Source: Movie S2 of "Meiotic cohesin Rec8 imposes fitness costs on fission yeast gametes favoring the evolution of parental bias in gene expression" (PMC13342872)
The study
The authors film Schizosaccharomyces pombe during sexual reproduction, when P- and M-type gametes pair, fuse into a zygote and form spores, and ask how each partner regulates proteins used in mating and meiosis.

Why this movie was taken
It tests the role of pheromone signalling. All cells are homothallic (one strain makes both P and M gametes) mfm1Δ mfm3Δ mutants, lacking two of the three M-pheromone genes; P-gametes sense this pheromone. Three rows are separate timelapses: Ste11-sfGFP (top), Rep1-sfGFP (middle), Rec8-sfGFP (bottom), all endogenous proteins, in green. Columns: brightfield (gray); sfGFP; mTagBFP2 (labelled blue, displayed cyan), cytosolic, made from an M-gamete-specific promoter and spreading into the partner at fusion; top row only, NLS-mCherry (magenta), marking nuclei. The top row starts just after the shift to nitrogen-free medium. Yellow dashed lines mark a pair of interest, labelled P and M. Each row has its own clock (hr:min from its start); last frame reads 16:00, 10:20 and 16:00. Scale bars 2 µm.

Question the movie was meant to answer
In these mutants, when, where in the cell and in which partner does each green signal appear or change?

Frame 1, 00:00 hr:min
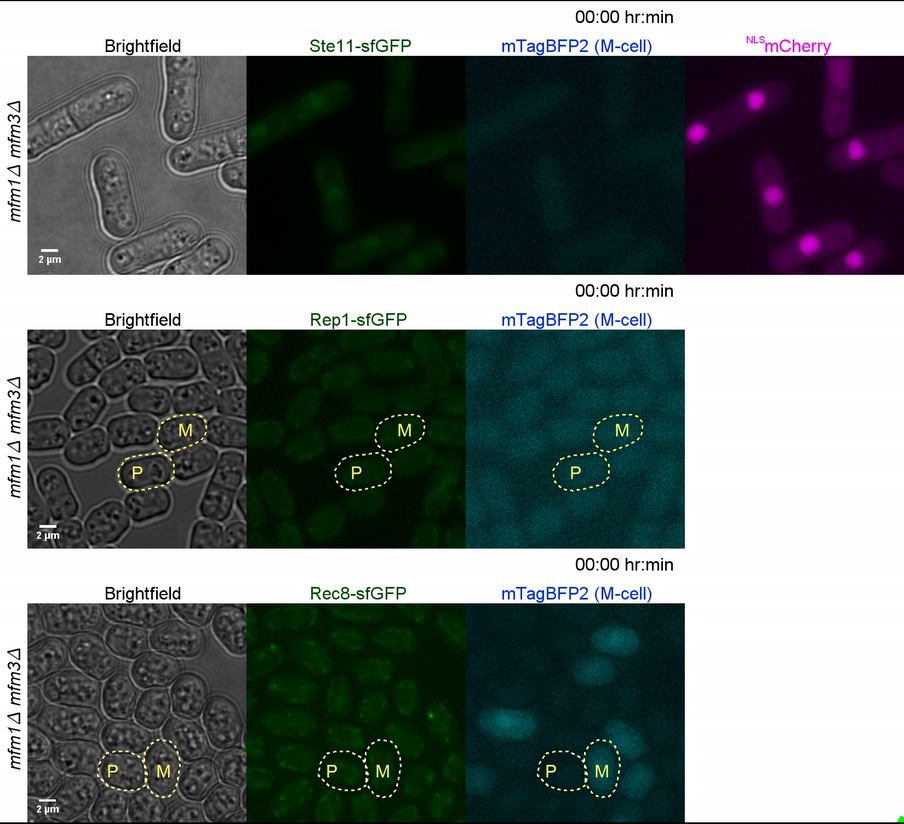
Fission yeast leaves the mitotic cycle and mates when nitrogen runs out. From other work, starvation induces Ste11, the transcription factor for mating genes, and pheromone signalling through a MAPK cascade boosts its activity. P-gametes sense M-factor and M-gametes sense P-factor. Rep1 helps activate genes for premeiotic S phase, and Rec8 is the meiotic cohesin that holds sister chromatids together. Because these cells keep only one M-factor gene, *mfm2*, P-gametes should receive a weakened signal while M-gametes still sense P-factor. The experiment can therefore ask whether each protein's timing in a partner depends on the signal that partner receives.

The Ste11 cells still look vegetative: they are long rods, one with a septum, each with a compact NLS-mCherry nucleus. Ste11 is faint, with slight nuclear enrichment in some cells, and no cell clearly stands out with the M marker. The cells in the other two rows are shorter and rounder, as expected after starved cells divide without regrowing. In the Rep1 row, neither marked partner shows a nuclear signal or distinct mTagBFP2. In the Rec8 row, several cells including the marked M-cell already express mTagBFP2, so M identity is established there. Its weak peripheral and punctate green signal is probably autofluorescence, since no nucleus is labelled. Neither marked pair has fused.

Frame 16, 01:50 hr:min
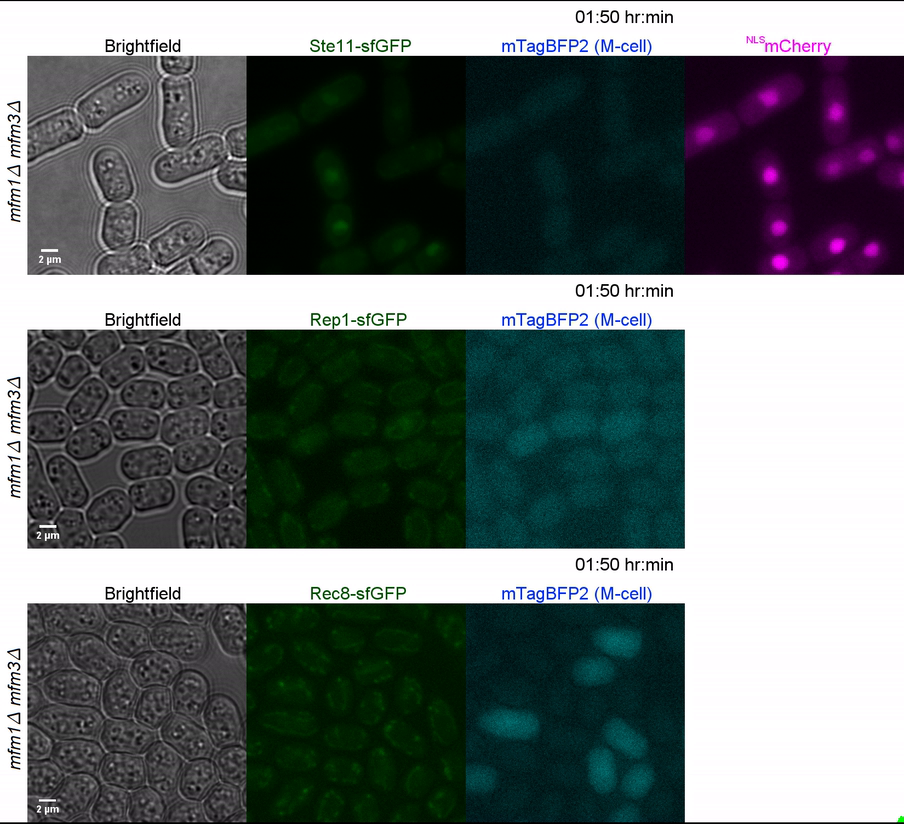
Starvation has not stopped cells already committed to division in the Ste11 row. The central rod segregates its nuclei to opposite poles by 00:40, then septates and separates. NLS-mCherry spills into the cytoplasm during this division and is regained by the daughter nuclei. Mitosis in this yeast is closed, with the nuclear envelope and pores intact (PMC4735346), so the spill probably reflects weaker retention or import of this reporter rather than envelope breakdown. The marked M-cell is one of the daughters, and the marked P-cell comes from a neighbouring division. Dividing without regrowth gives short cells, probably heading for the G1 arrest that mating requires. Ste11 is now clearly nuclear in both central daughters, including the future M-cell, but weaker and more diffuse in the P-cell. mTagBFP2 is still undetectable here, so this early difference could reflect time since division as much as pheromone.

In the Rep1 row, M-cells begin expressing mTagBFP2; the marked M-cell and another positive cell look slightly brighter for Rep1, a tentative first rise, while the P-cell stays at background. In the Rec8 row, the marked M-cell strengthens its marker, but no nuclear Rec8 appears. Neither marked pair there has fused.

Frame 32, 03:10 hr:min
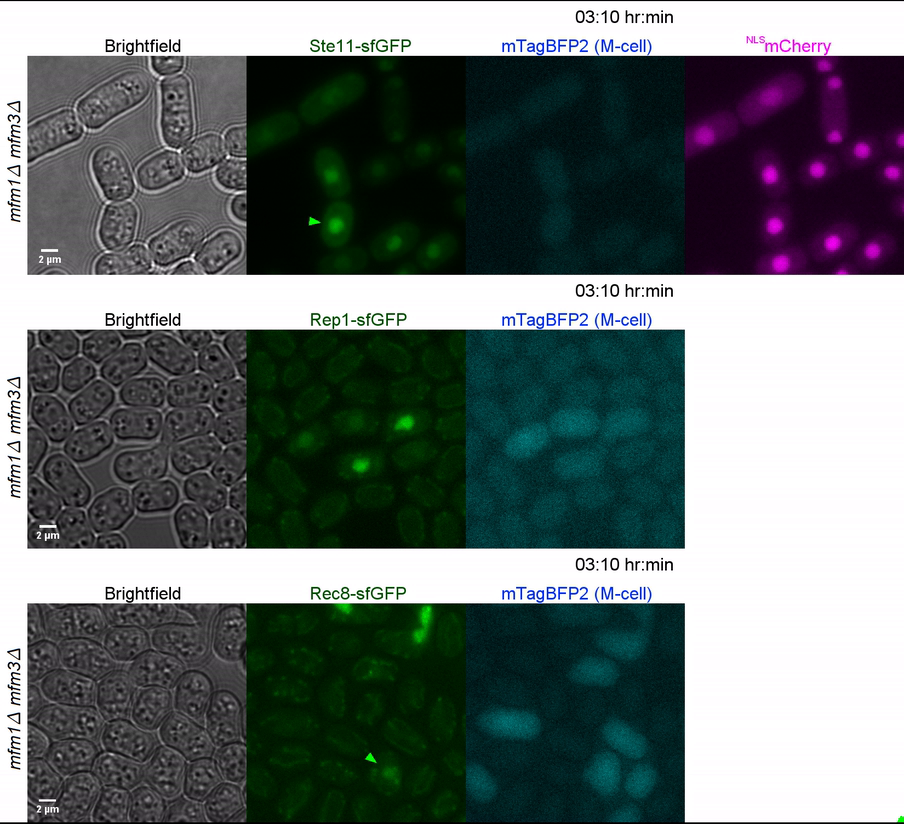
M-gametes take the lead in making meiotic proteins, but P-gametes can also start before fusion. In the Rep1 row, a nuclear signal appears abruptly in the marked M-cell at 02:00. Its P partner shows a weak nuclear signal from about 02:10 that is distinct by 02:50, and only at 03:00 does mTagBFP2 dim in the M-cell and fill the P-cell. This P-cell therefore switches on Rep1 itself, unless leakage too small for mTagBFP2 to report came first. Another mTagBFP2-positive cell gains weak Rep1 from 02:00, and an unmarked neighbour shows a faint rise that fades. The lag in P fits weak M-factor reception.

Rec8 follows the same M-first order more strictly. In one M-cell it appears weakly by 02:20, just before mTagBFP2 enters the neighbour at 02:30; two Rec8 patches then strengthen and join into one elongated mass, probably nuclei meeting and starting horsetail movement. The arrowed M-cell gains weak Rec8 by 02:50-03:00 while its mTagBFP2 remains confined. Fusion is not required to start Rec8, as other work also finds (PMC8061692).

Ste11 intensifies in the nuclei of the central daughters and is nearly twice as strong in the arrowed M-cell as in its P partner, before distinct mTagBFP2. More recently divided cells show weaker nuclear Ste11, and another rod is still in mitosis, so cell-cycle timing remains a confounder.

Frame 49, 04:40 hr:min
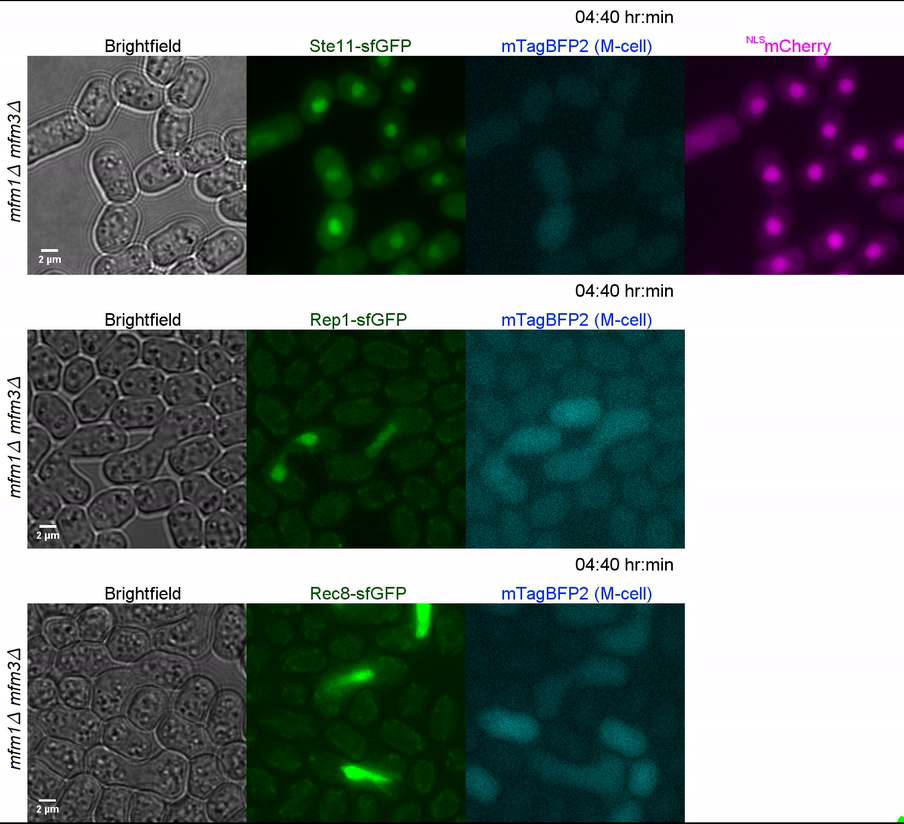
Rec8 now spreads to P-cells through fusion, whereas Rep1 does not wait for it. In the upper Rec8 pair, a weak M-nuclear signal precedes entry of mTagBFP2 into the P-cell at 03:20, and clear nuclear Rec8 follows there by 03:30. The arrowed pair also fuses by 03:20 and gains a weak P-cell signal by 03:30. Import of M-made Rec8, with new synthesis after fusion, could explain this. Rec8 then brightens sharply, and each pair forms one elongated mass that changes shape, consistent with karyogamy and horsetail movement. Unfused M-cells with strong mTagBFP2 lack clear Rec8, so M identity alone is insufficient.

In the marked Rep1 zygote the M- and P-nuclei converge and merge by about 04:00, and Rep1 then fades. In a second pair the M-cell has carried weak nuclear Rep1 since 02:00, and its P partner gains it at 03:40-03:50, while mTagBFP2 crosses only at 04:10. Both P-cells followed so far therefore start Rep1 before detectable mixing of their cytoplasm, and after their M partners.

Unfused cells accumulate nuclear Ste11 broadly, but at 04:40 it is still about 1.8 times stronger in the arrowed M-cell, whose mTagBFP2 is now detectable, than in its P partner.

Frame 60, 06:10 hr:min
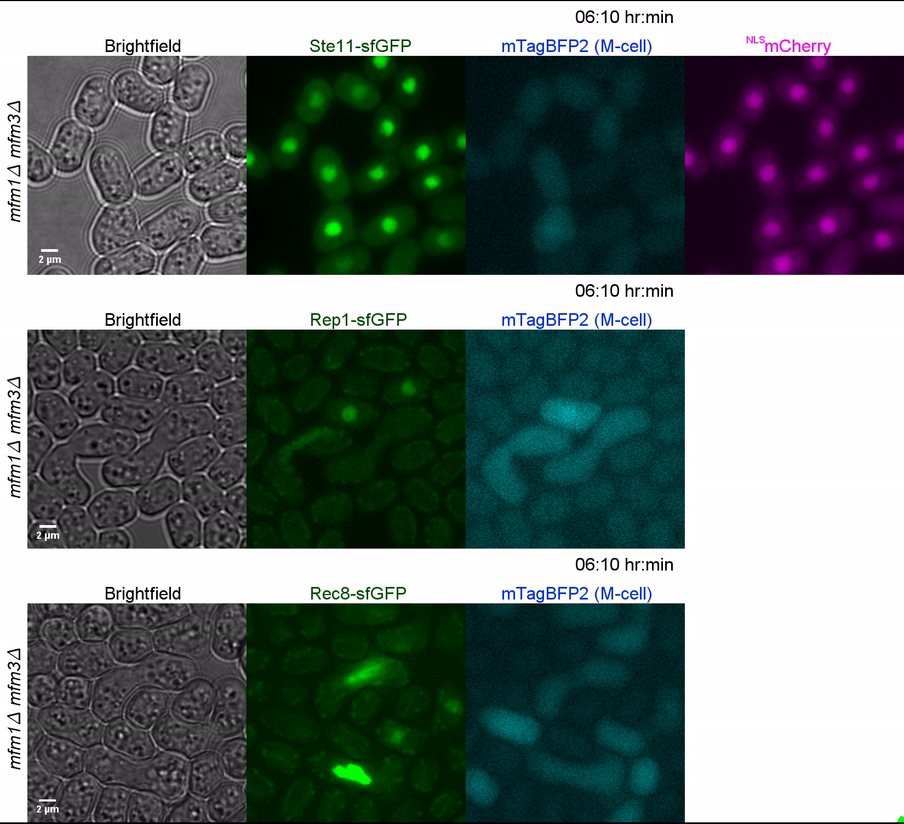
Rep1 appears as a short pulse around fusion. In the second zygote, the two nuclei that were still apart at 04:40 come together by 05:00 as one elongated mass, then lose most of their Rep1. The older zygote is near background by 05:40. Bleaching is an unlikely main cause, because Rep1 is rising at the same time in the nucleus of the unfused, strongly mTagBFP2-positive cell from about 05:00. A neighbour without the marker follows weakly by 05:30 and clearly by 06:10, with no mTagBFP2 transfer yet, so it is probably the P partner inducing Rep1 before fusion, again after M.

Rec8 outlasts Rep1: the two zygotes formed at 03:20 keep reorienting and reshaping their Rec8 masses, consistent with horsetail movement and chromosome-bound cohesin. The earliest zygote has lost its bright mass by 06:00-06:10, the first Rec8 clearance. A previously Rec8-negative M-cell gains weak signal at 05:50, one interval before mTagBFP2 enters a neighbour, whose nucleus then brightens too. M-cells thus acquire Rec8 asynchronously, perhaps when pheromone contact becomes strong enough.

In the Ste11 row, the last rod near the central cells finishes mitosis. The P-cell of the marked pair catches up: nuclear Ste11 in M is now only about 1.2 times that in P, so the earlier M bias was largely a delay in P.

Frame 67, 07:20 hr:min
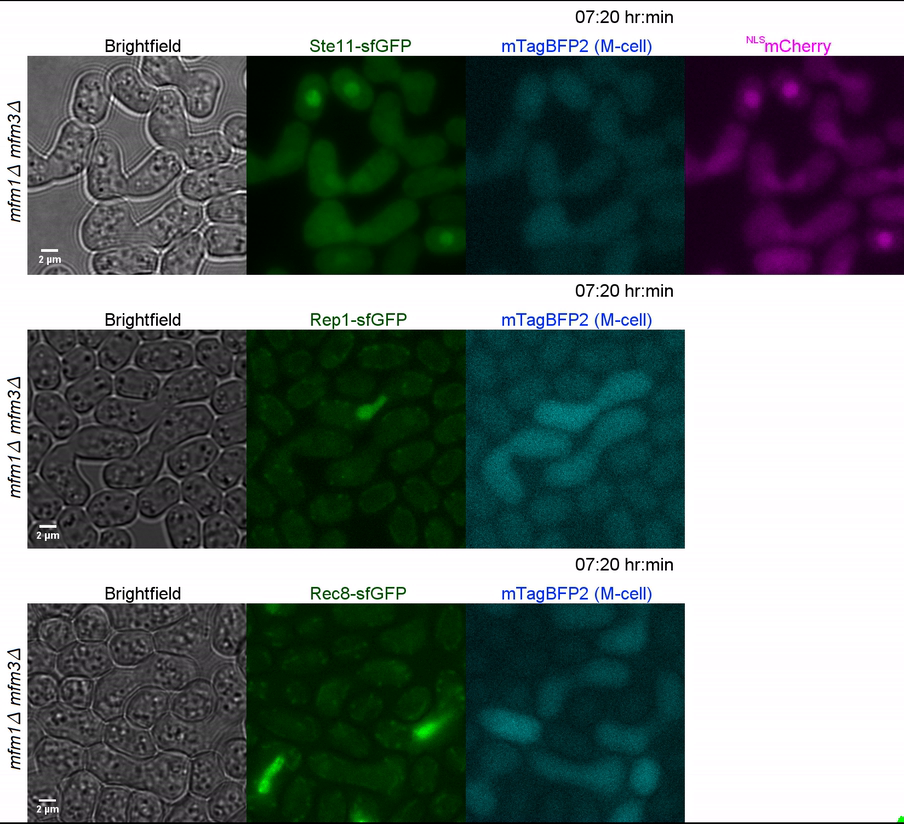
Fusion now sweeps through the Ste11 row. In the marked pair P-nuclear Ste11 has caught up with M by 06:20, before mTagBFP2 starts to enter the P-cell at 06:40. Nuclear Ste11 and NLS-mCherry persist for about 20 minutes after that, then spread together through both cells by 07:00. The central pair repeats this, with mTagBFP2 entering P by about 07:00 and both nuclear signals dispersed by 07:20; other pairs disperse from about 06:40. The delay after cytoplasmic mixing, and the joint release, imply lost nuclear confinement, perhaps around karyogamy, rather than selective Ste11 export or degradation. Two cells near the top and one at the edge keep both proteins nuclear.

In the Rep1 row, the unmarked neighbour proves to be the P-partner. Its nuclear Rep1 reaches full strength by 06:20 and mTagBFP2 crosses only from 06:30, so this is another P-cell inducing Rep1 before fusion. The nuclei join into a dumbbell by 07:10, then one mass.

The Rec8 horsetail-like masses compact and each splits in two, the arrowed zygote at 06:50 and the upper one at 07:00, consistent with meiosis I about 3.5 hours after fusion. Both have lost most Rec8 one interval later, probably through separase cleavage. Two new zygotes brighten and merge their Rec8 nuclei, which argues against bleaching. In one of them the P-nucleus shows faint Rec8 at 06:20, before mTagBFP2 transfer at 06:30 and no later than its M partner, so the M-first order is not absolute.

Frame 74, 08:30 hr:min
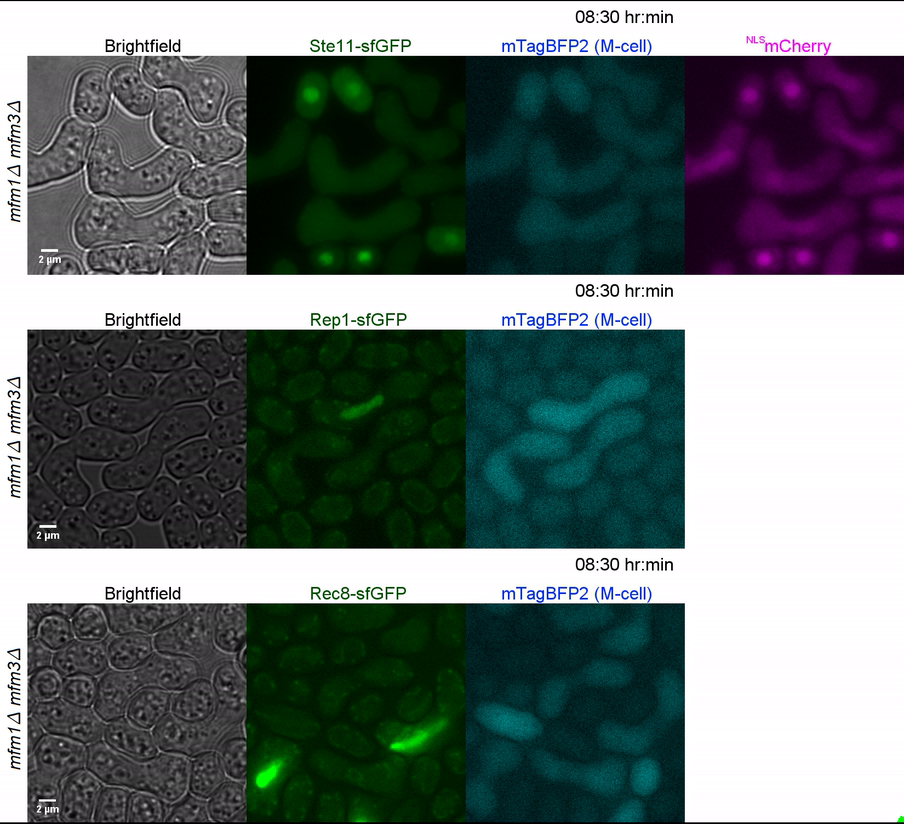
In the zygotes, the mating program appears to be winding down as meiosis proceeds. The fused Ste11 cells broaden their junctions, most clearly in the central pair, while their dispersed Ste11 fades. Nuclear Ste11 persists in the two unfused upper cells, so bleaching alone is unlikely; zygotes probably degrade or stop making it. NLS-mCherry remains diffuse, with elongated brighter patches in some zygotes that could be stretched nuclei. Below them, a late mitosis finishes by 08:00, and both daughters promptly show nuclear Ste11.

The newest Rep1 zygote keeps a merged nucleus that shifts and stretches along the cell while Rep1 gradually fades, so the Rep1 pulse outlasts karyogamy by over an hour here.

The two later Rec8 zygotes retain bright nuclei that sweep, bend and compact repeatedly, consistent with horsetail movement and chromosome-bound cohesin. The earlier zygotes stay near background, supporting lasting Rec8 removal, while a strongly mTagBFP2-positive M-cell still lacks nuclear Rec8.

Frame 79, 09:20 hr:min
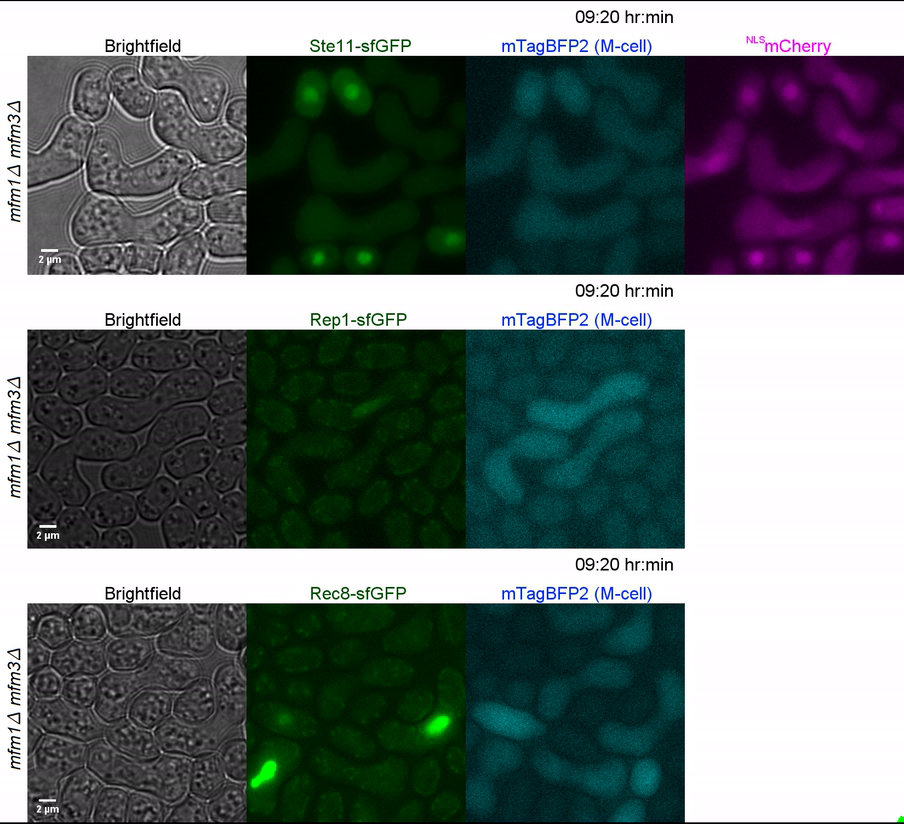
Pre-fusion induction of Rec8 now extends to the strongly mTagBFP2-positive M-cell that had stayed negative. It gains a weak nuclear signal by 09:10, still clear at 09:20, while its marker remains confined and one end tapers toward a neighbour. Polarised growth and Rec8 arriving together fit M-cells responding to P-factor once a partner is close, and show that this cell was late rather than unable.

The two Rec8 zygotes keep bright nuclei. The right-hand one alternates between stretched and compact until 08:50, then stays compact, perhaps as horsetail movement ends; the other still changes shape. Neither has divided or lost Rec8.

Rep1 falls to near background in the last zygote while its elongated nucleus still shifts back and forth, so Rep1 is cleared during probable horsetail movement, ahead of meiotic divisions.

In Ste11 zygotes, NLS-mCherry concentrates in changing patches without matching Ste11. Nuclear import therefore seems at least partly intact, and Ste11 loss is probably separate from the earlier joint dispersal. Unfused cells keep nuclear Ste11.

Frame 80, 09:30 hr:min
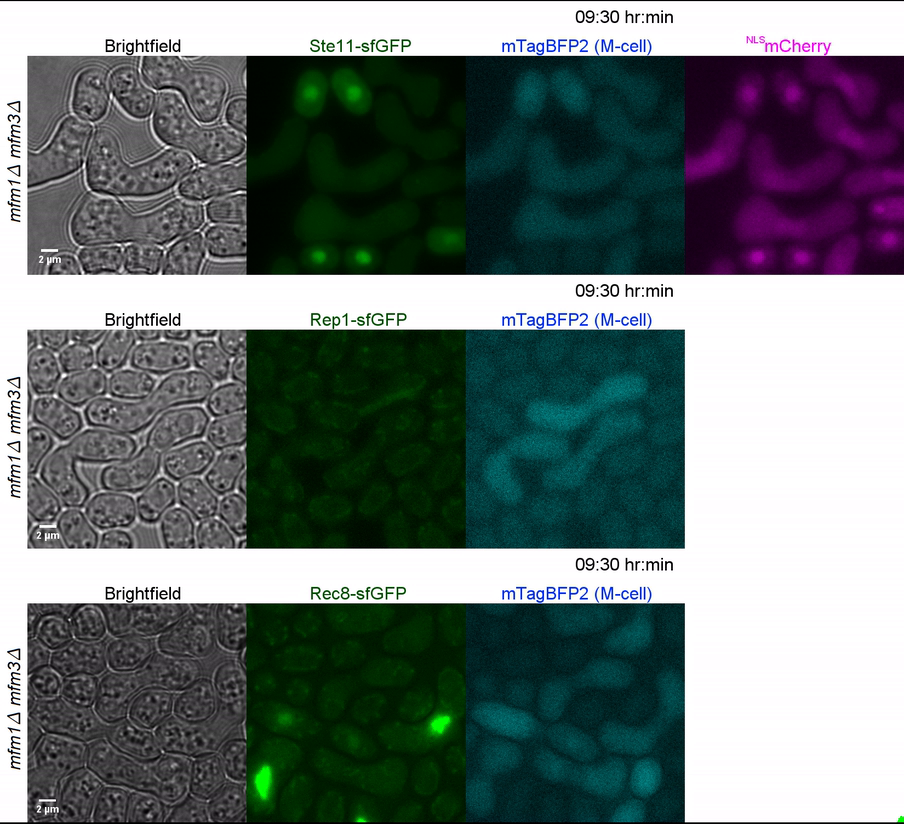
The late M-cell in the Rec8 row has now fused, passing its contents to a P-partner within one 10-minute interval. mTagBFP2, confined to that cell at 09:20, dims there and fills the neighbour at its tapered end. A faint central Rec8 signal appears in this P-cell at the same time, while the M-nucleus keeps its weak signal. This repeats the order seen in most earlier pairs: Rec8 starts in the M-cell and becomes clear in the P-nucleus only around fusion. Import of M-made protein could explain so quick an appearance, but a P-nucleus in an earlier pair showed faint Rec8 just before mixing, so the P-cell's own synthesis is also possible and the movie cannot separate them.

The two Rec8-bright zygotes remain in prophase, with Rec8 retained and nuclei still changing shape. The right-hand one becomes angular again, which weakens my suggestion that its horsetail movement was ending. In the Rep1 zygote, residual Rep1 stretches into a long thin streak along the cell, also consistent with horsetail pulling. The Ste11 zygotes are essentially unchanged.

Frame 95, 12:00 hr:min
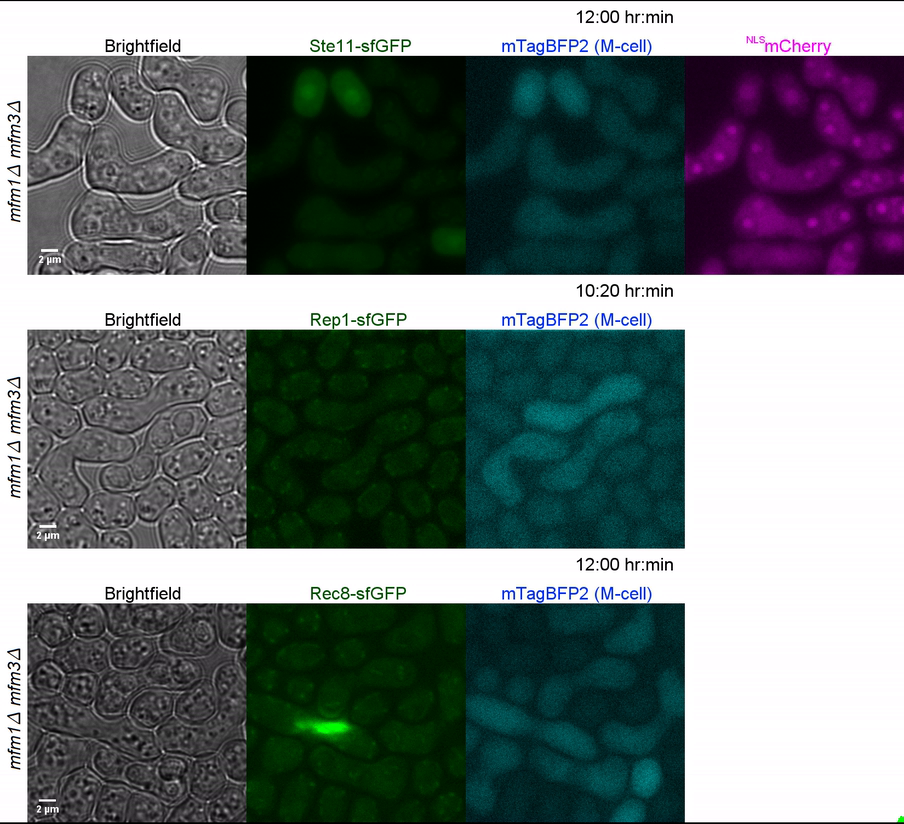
The zygotes are moving from meiotic prophase through the divisions toward spores. In the newest Rec8 zygote, the P- and M-nuclei brighten and approach each other across the junction by 10:00, forming one mass by 10:20. Rec8 rises far above its pre-fusion level, so new synthesis in the zygote probably dominates after any initial import. The stretched mass then shuttles along the cell through 12:00, as expected for horsetail movement. The two older zygotes divide: Rec8 parts into two masses at 09:50 in one and 10:10 in the other, and is gone from each an interval later. Segregation followed at once by loss fits cleavage at meiosis I, about 3.7 hours after fusion in both.

In Ste11 zygotes, NLS-mCherry reconcentrates into several nuclei each from about 11:10, fitting meiotic products with restored import. Ste11 does not return with it. The two late-born cells, probably sisters, fuse by 10:40 and disperse and lose nuclear Ste11. The unfused upper cells gain mTagBFP2 while nuclear Ste11 weakens by roughly a quarter, so a partial decline does not require fusion.

Rep1 reaches background by 10:00, and smooth round bodies, probably forming spores, appear in an older zygote by 10:20, where this row ends.

